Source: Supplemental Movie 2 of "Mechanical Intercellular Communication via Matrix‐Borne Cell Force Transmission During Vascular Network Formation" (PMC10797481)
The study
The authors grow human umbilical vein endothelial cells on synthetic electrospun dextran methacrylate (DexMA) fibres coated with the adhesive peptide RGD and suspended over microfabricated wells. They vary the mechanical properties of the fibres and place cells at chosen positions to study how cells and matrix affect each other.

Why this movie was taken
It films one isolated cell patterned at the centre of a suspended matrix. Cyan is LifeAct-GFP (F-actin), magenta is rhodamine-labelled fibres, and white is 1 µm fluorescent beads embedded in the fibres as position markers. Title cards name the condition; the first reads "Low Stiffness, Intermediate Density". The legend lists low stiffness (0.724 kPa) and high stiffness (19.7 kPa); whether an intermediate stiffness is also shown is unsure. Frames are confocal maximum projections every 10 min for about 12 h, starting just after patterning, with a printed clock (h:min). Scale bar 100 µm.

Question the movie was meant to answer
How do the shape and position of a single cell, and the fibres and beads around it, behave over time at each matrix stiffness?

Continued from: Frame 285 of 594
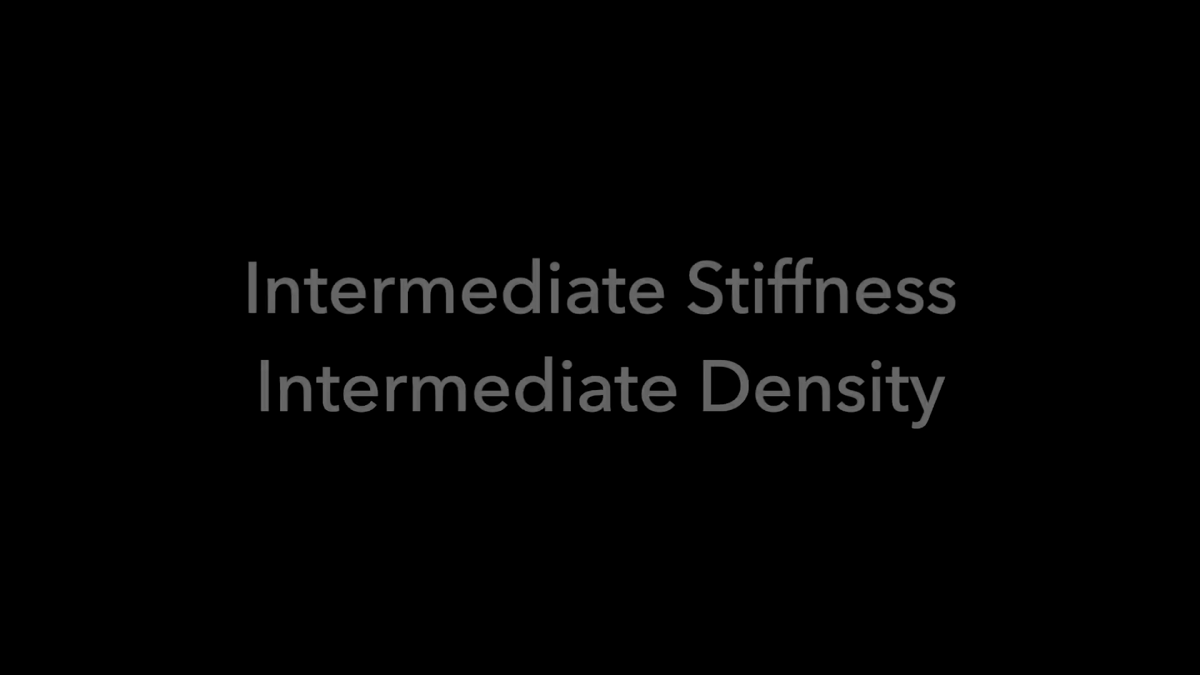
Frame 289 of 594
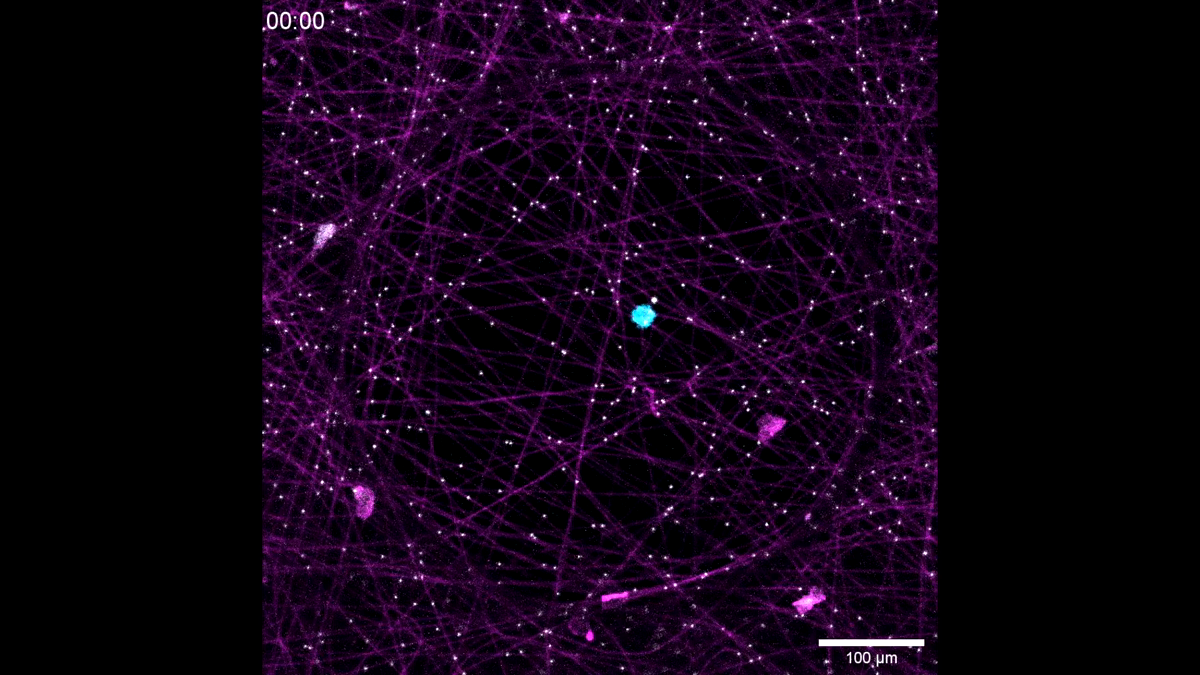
The intermediate-stiffness cell is attached but has barely begun to spread at 00:00. LifeAct-GFP outlines a compact, nearly round body about 23 µm across, with a slightly scalloped edge and no clear protrusions, so F-actin probably still lies mainly in a cortical shell and few adhesions have matured. It starts less spread than the soft-matrix cell, which was already spiky and 30–40 µm wide. The delay need not reflect stiffness, since time since seeding and local fibre contact could also differ.

It resembles the collapsed soft-matrix cell in size, but here fibres run past without converging and beads remain scattered, with only one bright bead or small cluster close by. That favours a cell that has not yet pulled much over one that has gathered matrix and retracted. It sits roughly 40 µm from the centre of the well, far from the rim, so later inward bead movement should report nearly all of its contraction. The larger LifeAct-negative clumps are probably fibre material, not neighbouring cells.

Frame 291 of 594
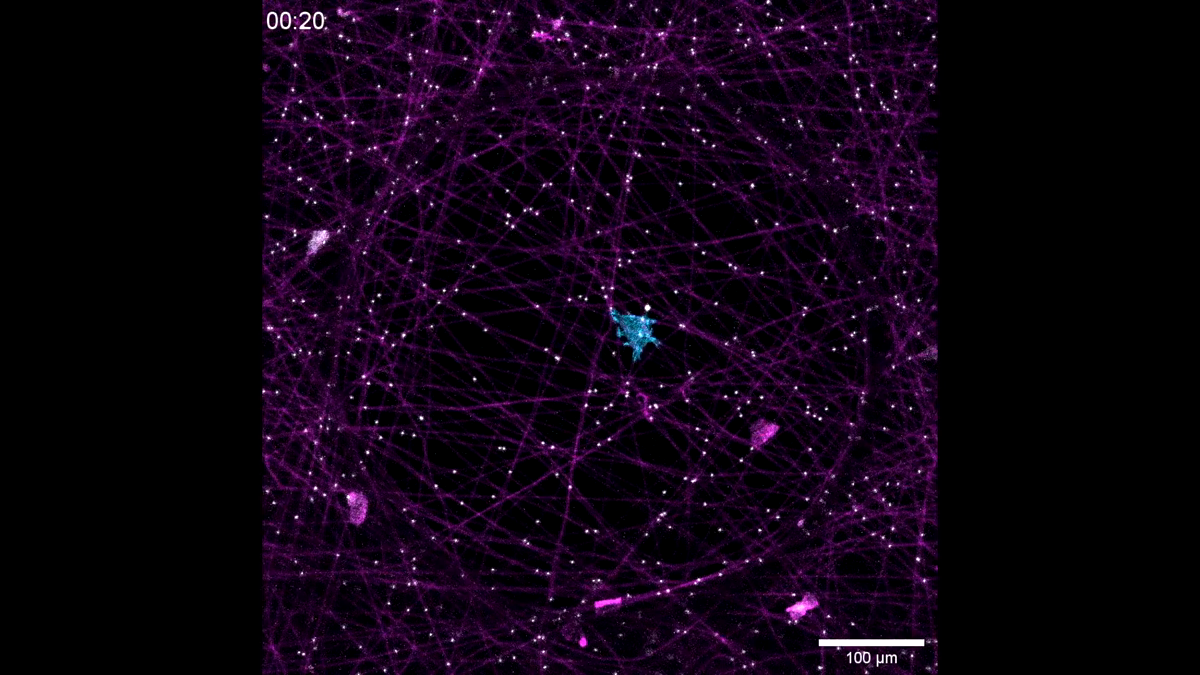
The endothelial cell is now spreading along the fibres, which it does before visibly gathering them. It turns angular with one short tip by 00:10, then by 00:20 throws out several F-actin-rich prongs and reaches about 45–50 µm across. After subtracting the drift shared with the rim, its upper edge roughly holds while the opposite side advances about 20 µm, so this is uneven spreading rather than migration. One prong meets a long fibre at a bend already present at 00:00. The dimmer LifeAct-GFP probably reflects a thick, rounded cortex thinning into a flatter body, not F-actin loss.

The nearest beads mostly move only with the drift, with a residual inward shift below 1 µm. The soft-matrix cell had drawn beads in by 3–7 µm in the same time. Stiffer fibres could explain this, but this cell started rounder and may simply have built up less adhesion and myosin tension so far.

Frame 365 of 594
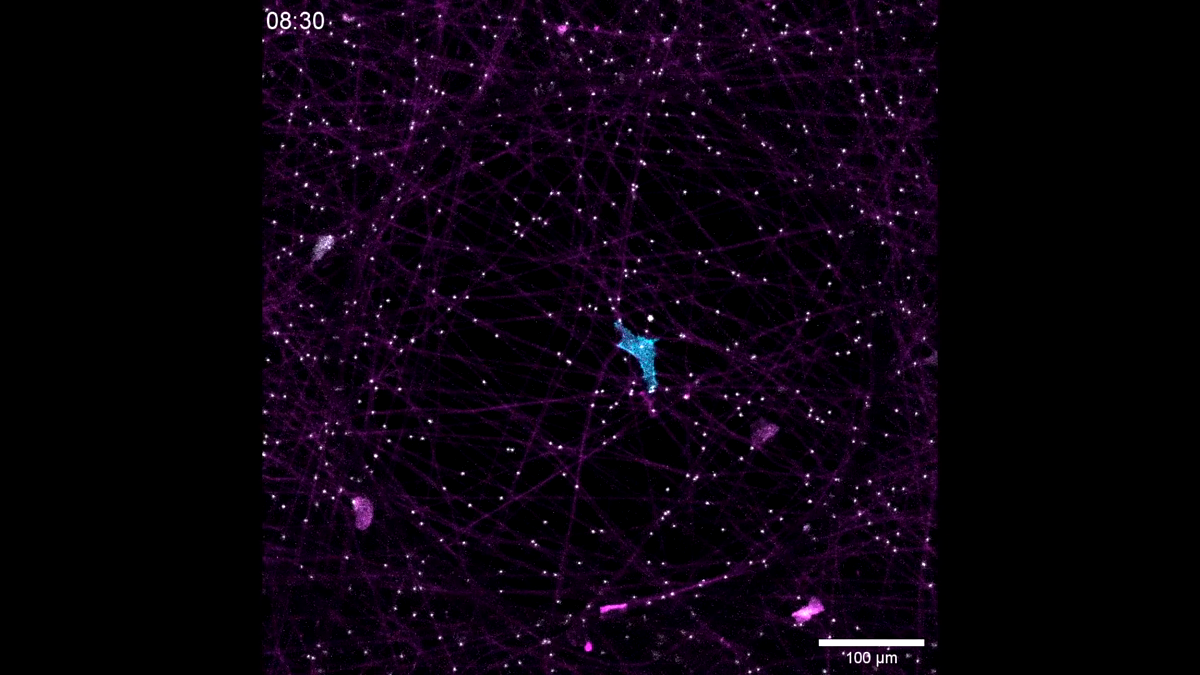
The intermediate-stiffness cell now pulls its matrix inward, but keeps its protrusions instead of collapsing into a ball. After subtracting rim drift, beads on most sides lie about 4–8 µm closer, including beads nearly 150 µm away. The pull first shows by 00:40, once the cell has spread. Much of the nearby recruitment is in place by 01:40, when the cell is compact and tapered, then largely holds while farther beads keep creeping in, suggesting that myosin tension approaches a balance with fibre resistance.

The bright bead cluster above the cell is drawn about 14 µm onto its edge by 01:40, then springs back about 5 µm by 02:10 as that edge withdraws, so these fibres store some force elastically, as the soft matrix partly did while its cell was round.

The cell stretches to about 80 µm by 04:20, branches in several directions by 07:10 and is bipolar again at 08:30. Prongs are replaced while the body shifts only about 20 µm net, so it probes without a lasting front. Firmer fibres probably let remaining adhesions bear load as others release.

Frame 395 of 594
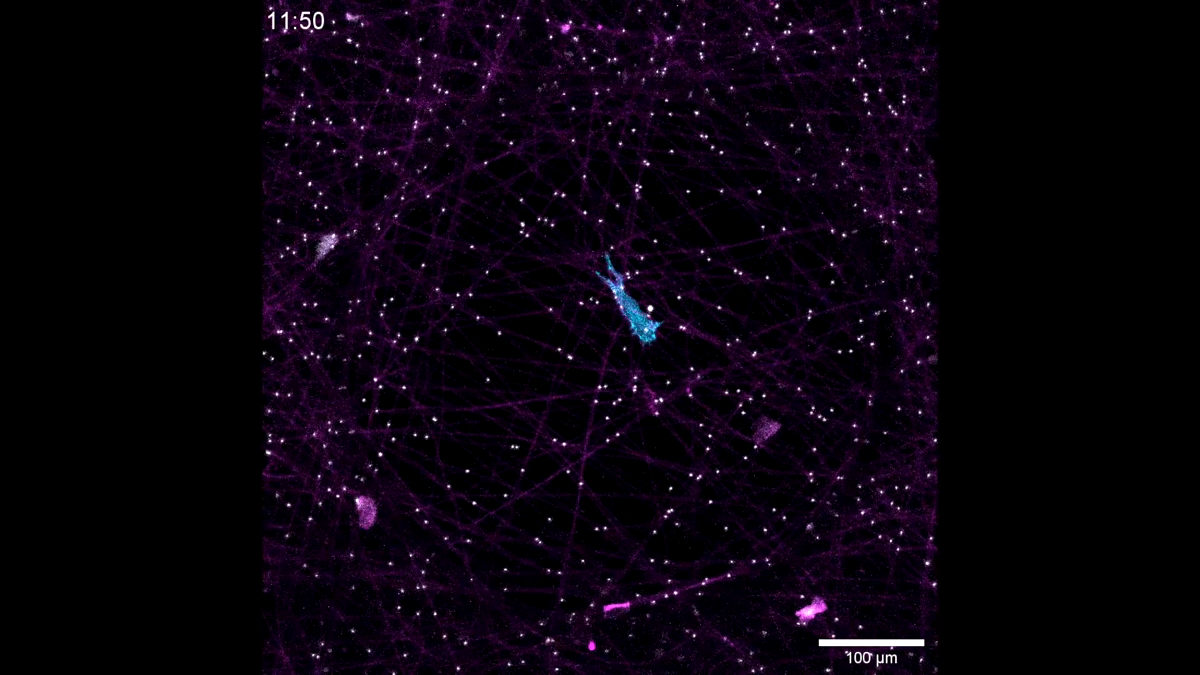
The intermediate-stiffness cell resolves its competing prongs into one direction and begins to migrate. Until 09:40 it stays branched, with prongs pulling on opposite sides and little net movement. Between 10:10 and 10:40 the lower prong retracts by about 30 µm and the cell shortens, though its upper prong keeps its hold, and beads just ahead of that prong are pulled 8–10 µm back toward the body. That end then advances about 40 µm by 11:50 and forks, and those beads return almost to where they were. The body moves at about 20 µm/h from 10:10, so the lack of a lasting front noted earlier was temporary.

Release of the losing adhesions probably let myosin tension draw the body toward the anchored side, freeing actin assembly for a single front. Fibre and bead signal along the leading stem suggests it also gathers matrix there.

The bright bead cluster now touches the cell's side and has shifted roughly 8 µm in its direction of travel. That also takes it back to about its starting level, so it may be recoiling from the earlier pull as much as being dragged. The gathered fibres left behind show no clear recoil. Recovery here is therefore partial: some recruited matrix persists, as on the soft fibres.

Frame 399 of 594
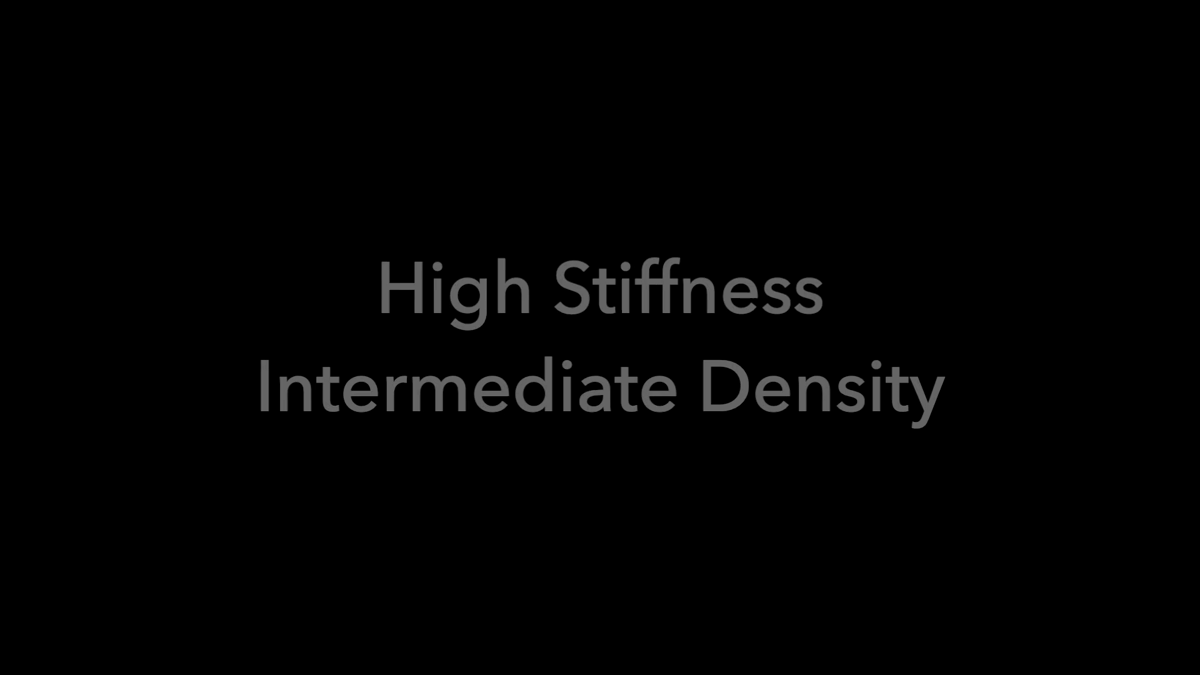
The intermediate-stiffness cell is still migrating when its record ends at 12:00, with two fronts still competing. In the last 10 min both prongs of its fork lengthen, one by about 9 µm and the other by about 5 µm, while the rear follows by only 2–3 µm. Actin assembly probably drives both tips outward before either set of new adhesions bears enough load to pull the body along. Apart from slight shared drift, nearby beads and gathered fibres hold still, so these prongs add no measurable recruitment and the fibres behind still do not recoil.

Both cells so far pulled in matrix and later migrated; what differed was the softer matrix's long rounded phase. At high stiffness (19.7 kPa, about 27 times the soft fibres), similar forces should displace beads much less. If this next cell spreads and migrates with little bead movement, visible recruitment is not a prerequisite for migration. No cell is visible yet.

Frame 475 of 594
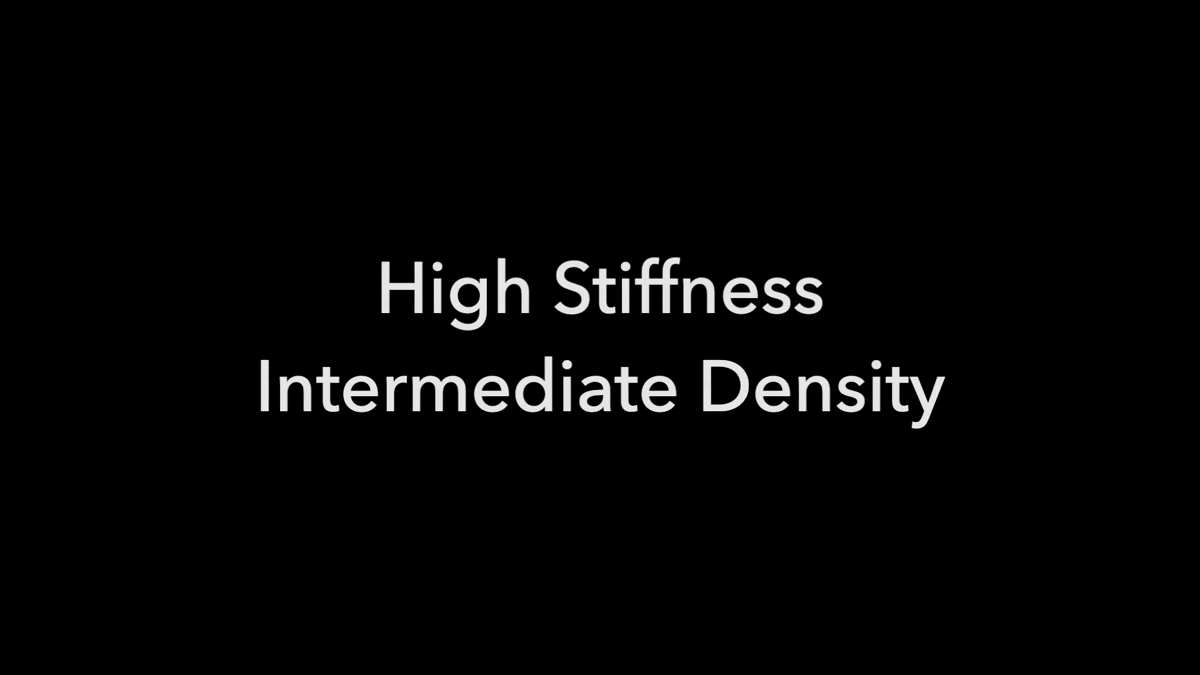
The high-stiffness cell and its matrix are still hidden behind the title card, so no recorded biological time has passed and its adhesion, spreading and pull on the fibres remain unknown.

Stiffer fibres need not simply favour spreading. In earlier work with mesenchymal stem cells on similar synthetic fibres, cells spread and built adhesions better on softer networks, because pulling fibres together gathered ligand beneath them. If this endothelial cell cannot recruit its matrix, it may be left with few, separated fibres to grip, and probably narrow protrusions that follow those fibres. Still beads would not mean a relaxed cell: with a bead detection limit near 2 µm, myosin tension could be high while these fibres barely move. Recoil of the cell's own tail on release would be a better sign of tension here than bead displacement.

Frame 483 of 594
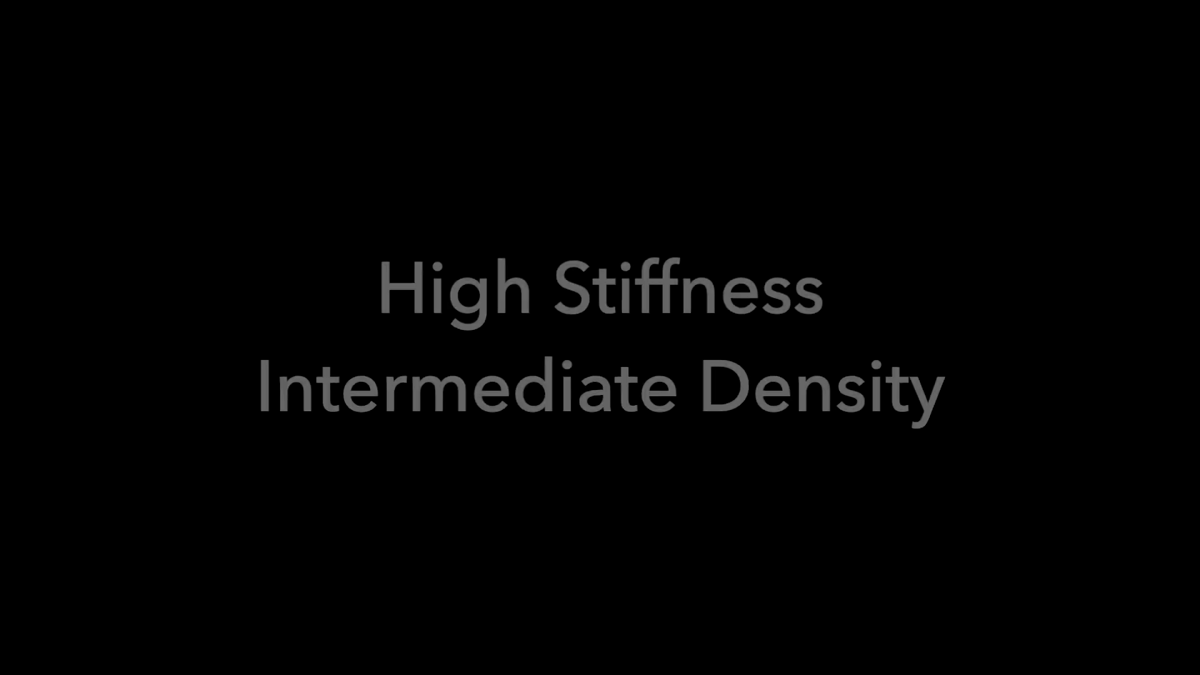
The high-stiffness cell and its matrix are still hidden as the title fades out, so no recorded biological time has passed and its adhesion, spreading and pull on the fibres remain unknown.

When they appear, the direction of any bead movement will matter as well as its size. A thin fibre bends far more easily than it stretches, so even a stiff one may yield a little where the cell pulls it sideways, yet hold almost still where the cell pulls along its length. If that is how this network carries load, prongs running along fibres would probably keep the firmest grip while their beads stay put, and any small bead shifts should be sideways and close to the cell. If beads far away still converge, the network is softer as a whole than its single fibres suggest, perhaps because fibres slide or reorient where they cross.

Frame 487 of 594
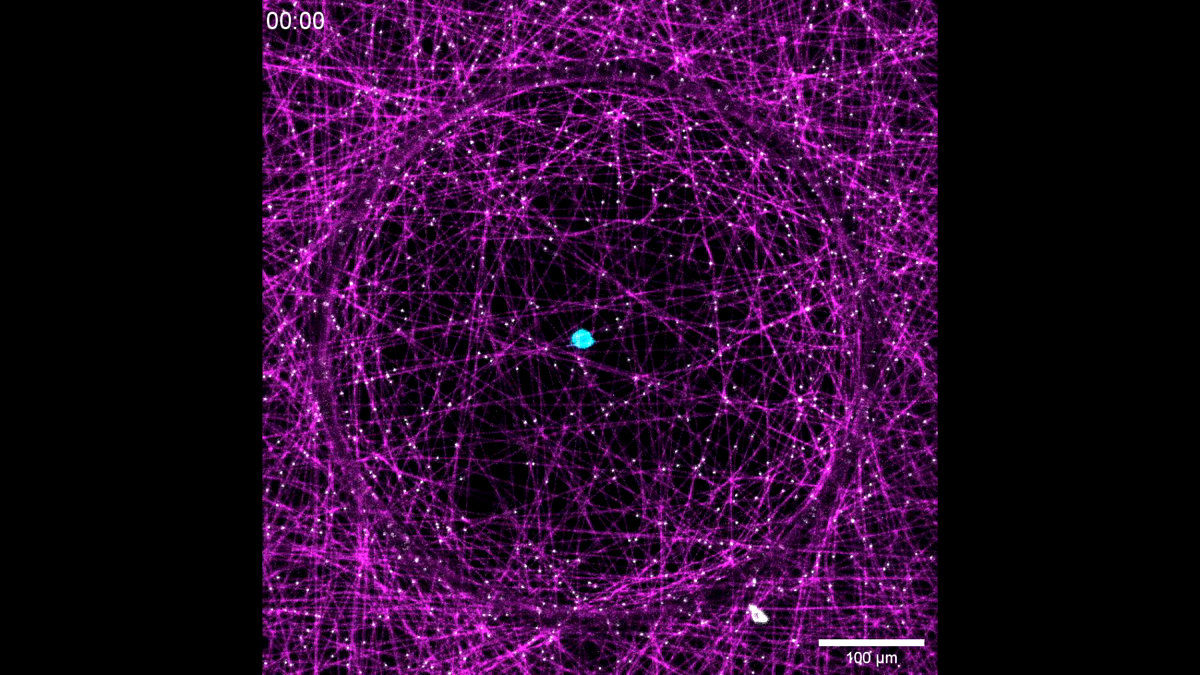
The high-stiffness cell has attached but hardly spread at 00:00. LifeAct-GFP shows a compact, round body about 20 µm across, so F-actin probably still lies mostly in its cortex. Two fine processes a few micrometres long leave its lower flanks in opposite directions, roughly in line with nearby fibres. They could be early protrusions gripping RGD through integrins, or retraction fibres left from patterning; one frame cannot tell.

The cell starts much as the intermediate-stiffness cell did, making that pair the fairer comparison. It sits about 10 µm from the well centre in a sparse patch, with the nearest beads roughly 20–30 µm away, so limited local ligand could slow spreading independently of stiffness.

The matrix shows no radial convergence on the cell. A loose bundle passes beside and below it, and some fibres farther off are already curved. These features belong to the baseline and should not be credited later to contraction, though such slack fibres could straighten easily even if their material is stiff.

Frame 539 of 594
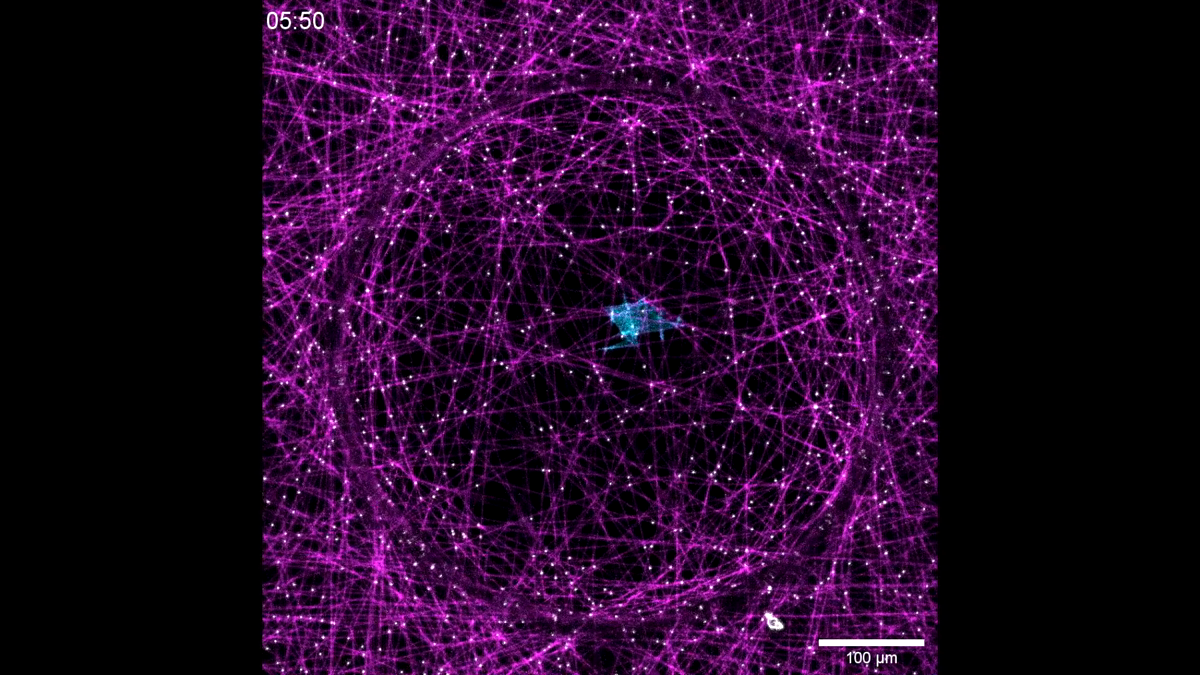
The high-stiffness cell spreads and then migrates without visibly gathering its matrix. It stays a ball through 00:20, then within 10 min throws out straight F-actin-rich spikes on all sides, and by 01:00 it has flattened to about 90 µm across with processes along several fibres. So its first spreading came slightly later than the intermediate cell's, but went further. It stretches to about 115 µm by 03:00, its rear anchored where fibres converge; that rear then lets go and shortens by about 50 µm by 04:50 while the front keeps its hold and advances, leaving a broad, spiky cell. Net travel is roughly 45 µm after subtracting the drift shared with the rim.

Beads around it, even those touching the cell, mostly stay within 1 µm of their drift-corrected starting places, and beads now overlapping the cell fit ones it has moved over. Visible recruitment is therefore not a prerequisite for migration here.

The fast rear retraction suggests myosin tension is present, while the stiff fibres probably bear it with little displacement. In earlier work, fibroblasts in stiff DexMA matrices likewise migrated continuously with little matrix stretch (PMC6414652). Unlike the soft-matrix cell, this one is not seen to collapse, probably because its adhesions have firm anchorage.

